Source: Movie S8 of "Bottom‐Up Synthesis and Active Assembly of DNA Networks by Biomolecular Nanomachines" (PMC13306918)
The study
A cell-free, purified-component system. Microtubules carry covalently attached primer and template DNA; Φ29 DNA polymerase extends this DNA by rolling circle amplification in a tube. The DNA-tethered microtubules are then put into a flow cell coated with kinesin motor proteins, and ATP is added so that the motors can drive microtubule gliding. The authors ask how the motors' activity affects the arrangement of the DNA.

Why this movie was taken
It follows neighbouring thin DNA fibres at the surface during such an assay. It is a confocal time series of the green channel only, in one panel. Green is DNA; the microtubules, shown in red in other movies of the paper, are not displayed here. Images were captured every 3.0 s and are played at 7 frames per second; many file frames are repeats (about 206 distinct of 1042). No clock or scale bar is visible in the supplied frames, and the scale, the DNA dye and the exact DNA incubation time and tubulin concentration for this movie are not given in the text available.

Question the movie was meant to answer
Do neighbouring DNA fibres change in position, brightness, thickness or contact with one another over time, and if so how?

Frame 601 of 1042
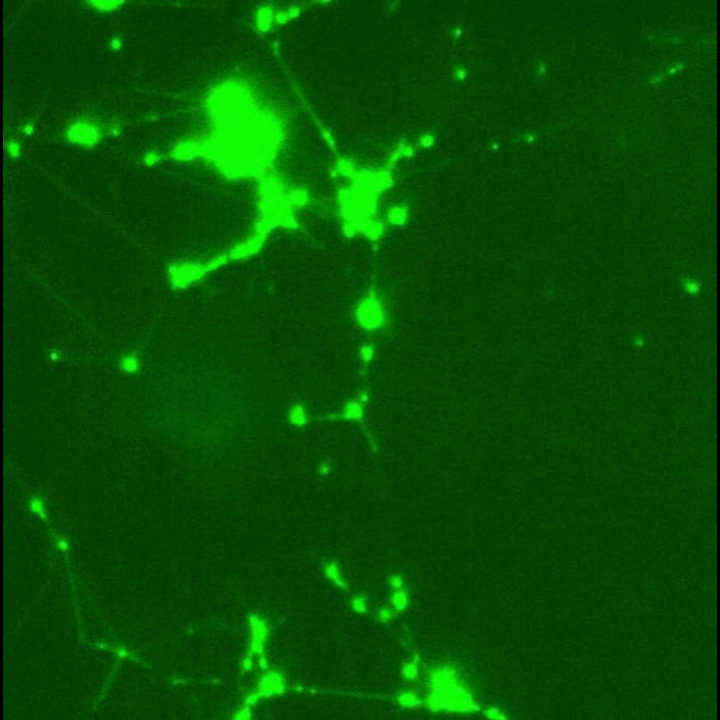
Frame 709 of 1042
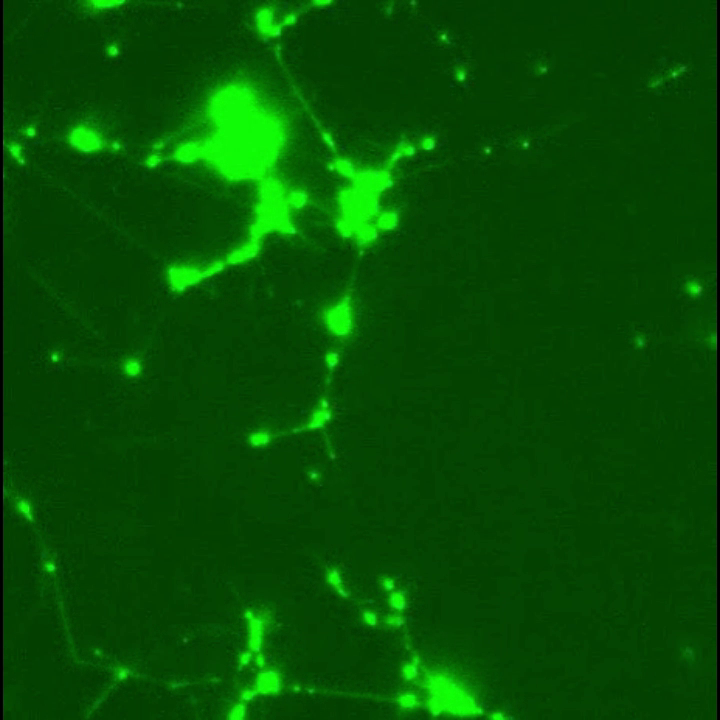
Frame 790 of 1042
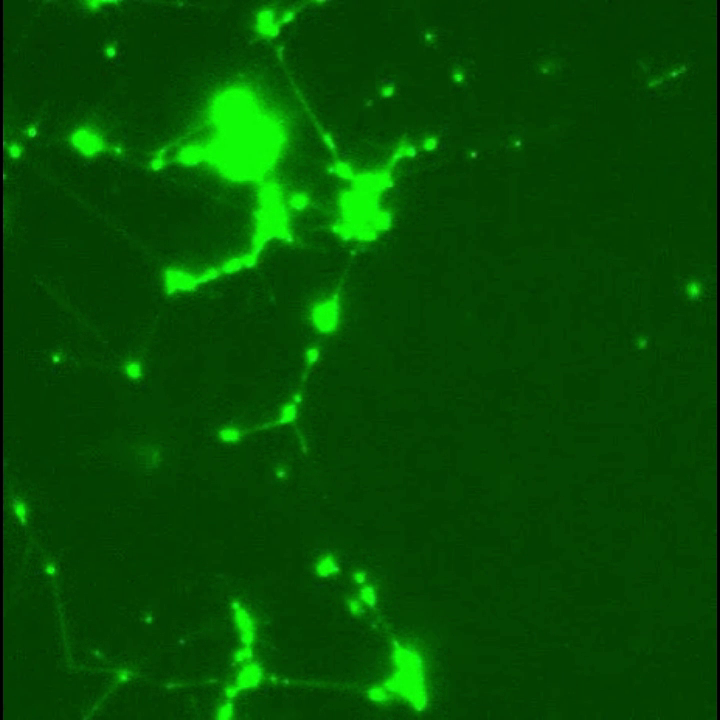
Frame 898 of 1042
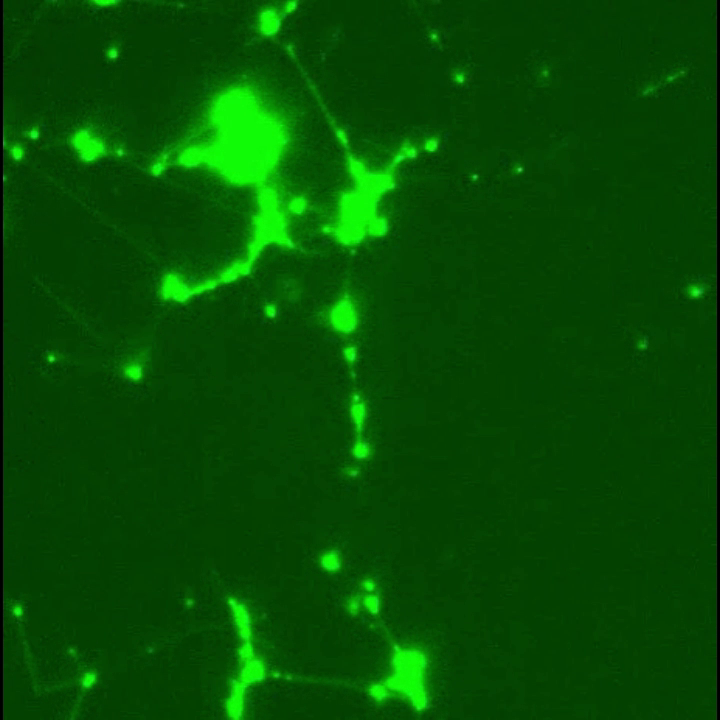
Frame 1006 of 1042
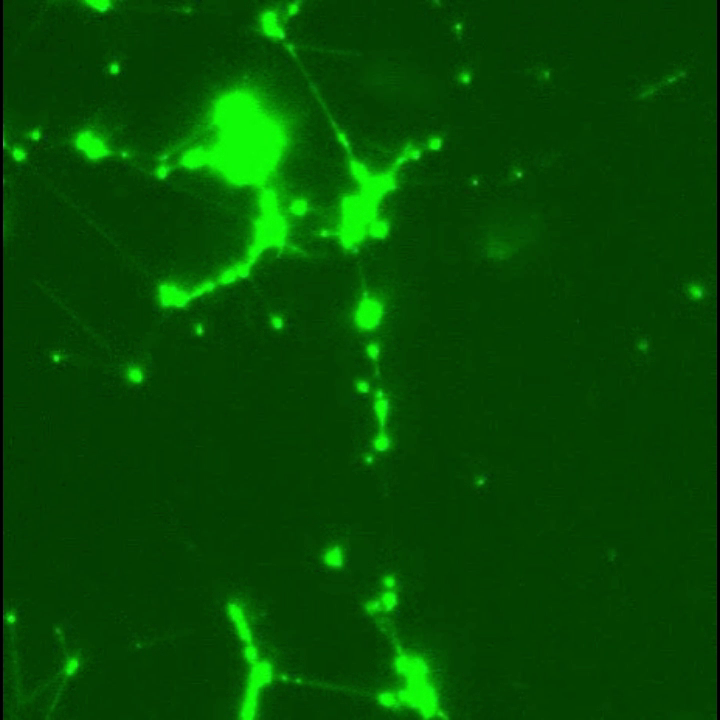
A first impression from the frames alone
A round DNA body separates from the lobed left aggregate as its neck narrows. Frames: a knob on the right side of the aggregate becomes a distinct round bead in contact with it (622–744). By 842–898 a gap separates them, and the bead then persists in the web of faint fibres between the two aggregates. The knob stays nearly in place while the aggregate's neck becomes narrower, so the aggregate may be retracting and leaving a dense node behind, rather than ejecting a bead. Inference: DNA aggregates can fragment or shed condensed nodes under slow pull, the opposite of bundling. The notes and the movie's question do not cover this. Saturation limits edge precision.

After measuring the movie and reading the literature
A DNA lump slowly parts from its cluster
In one film titled "DNA bundling and thickening", one rounded DNA lump about 1 µm wide came apart over a few minutes from a larger DNA cluster as the cluster's edge drew back, while another lump in the same field merged.

Three tests that the motor-driven reading needs cannot be run: the movie has no microtubule channel, no z-stack and no motor-off partner. What follows concerns shape and motion; cause is inference.

DNA grown on microtubules is drawn by surface kinesin into beaded fibres and lumps. The authors show Movie S8 as thickening. The finding says that a round body separates from the lobed left aggregate. In the one event measured, it does. A knob sits on the lobe's flank from the first image. Sampled images to frame 567 show a stub with no resolved waist; a waist appears at frame 611. The junction then dims from 245 to 152 by frame 1039. At a threshold of 200 the bodies are last joined at 474 s; at 160 they never part. From 480 s the gap is no brighter than their summed halos.

Between frames 653 and 1039 the lobe flank retreats 10 pixels (0.7 µm) and the bead's outer edge 3, while the neck thins from 24 pixels at frame 611 to 9. This favours withdrawal over ejection. The bead is not truly still: it moved left earlier, and may move about 5 pixels down after separation, though drift marks disagree by about 4 pixels there.

Two fixed spots keep steady sharpness, so global focus is not the cause; bleaching is too small. The bead's own edge sharpens, so a local height change or compaction remains possible. Saturation leaves open whether one body split or two adhering nodes parted.

Repeats are few. A second small bead in S8 was separate in only 2 of 9 sampled images and rejoined between them, so I do not count it. One of five other movies, S5, shows a node losing its link to a string and rounding up over microtubules, judged by eye. S6 shows branch rupture, a different event. Three movies were not examined closely enough to score. In S8 itself a knob merges into the central aggregate, so merging and parting coexist in this field.

The paper reports fibres breaking in under 3 s (Figure 5B) and cites S8 only for thickening. None of its six figures shows this slow parting. The nearest other paper opened, on DNA droplets, notes that droplet fission by sequence design is known. What remains new is one measured slow parting in a gliding assay: real, modest, and not shown to be general. Unsaturated z-stacks with a microtubule channel would decide between fission and parting.

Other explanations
1. Two adhering nodes pulled apart. For: rounded knob from frame 181; fibres here are bead strings. Against: no waist resolved at T=235 in sampled frames 181–567, but blur and saturation could hide one. 0.45; compatible with withdrawal, exclusive of fission.
2. Ejection of a bead from the lobe. Against: x motion is mostly the flank's. For: the bead may shift about 5 px down. 0.07.
3. Focus, bleaching or threshold alone. For: bead edge sharpens; timing depends on threshold. Against: two fixed spots stay in focus, background loss is 6–7%, gap opens at four of five thresholds. 0.05.
4. Bead arriving from outside. Against: present in every sampled frame with no incoming track. 0.03.
5. Local tilt or lift of lobe or bead out of plane. No z data; fixed surface spots do not exclude it. 0.12, possibly together with the main account.

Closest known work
PMC13306918 (source, opened): same system; sudden breaking of stretched fibres. Here, dense bodies part over minutes.
PMC10044877 (opened by keyword passages): measures fusion of DNA-nanostructure droplets and notes that DNA droplet fission was already achieved by sequence design in earlier work. So splitting of DNA bodies is known; the passages I read describe no motor pull. Different: designed droplets at elevated temperature, not amplified DNA on gliding microtubules.
PMC10275875, PMC10133263 (not opened, listings only): vacuoles in DNA droplets under cutting enzymes; kinesin vortex flow in water/water droplets.
What is left as new: one measured slow parting of a DNA node in a kinesin gliding assay. Six searches found no direct precedent, within titles and abstracts of open papers.

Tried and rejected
Second S8 bead on the central aggregate's left flank: narrowed. At T=200 it was separate in 2 of 9 sampled images (953, 1039) and joined again at 995 between them; it shifts away from an aggregate whose left edge had itself moved left. It is not counted as a second clean separation. A first automatic bead track slipped into the lobe before about frame 450 and its early positions were discarded. Two other fixed marks wandered. Kymograph jumps near frames 350 and 725 were checked; no splice seen. The largest aggregate was unusable as a sharpness control and was replaced by two fixed spots. DNA mass was not measured because of clipping.

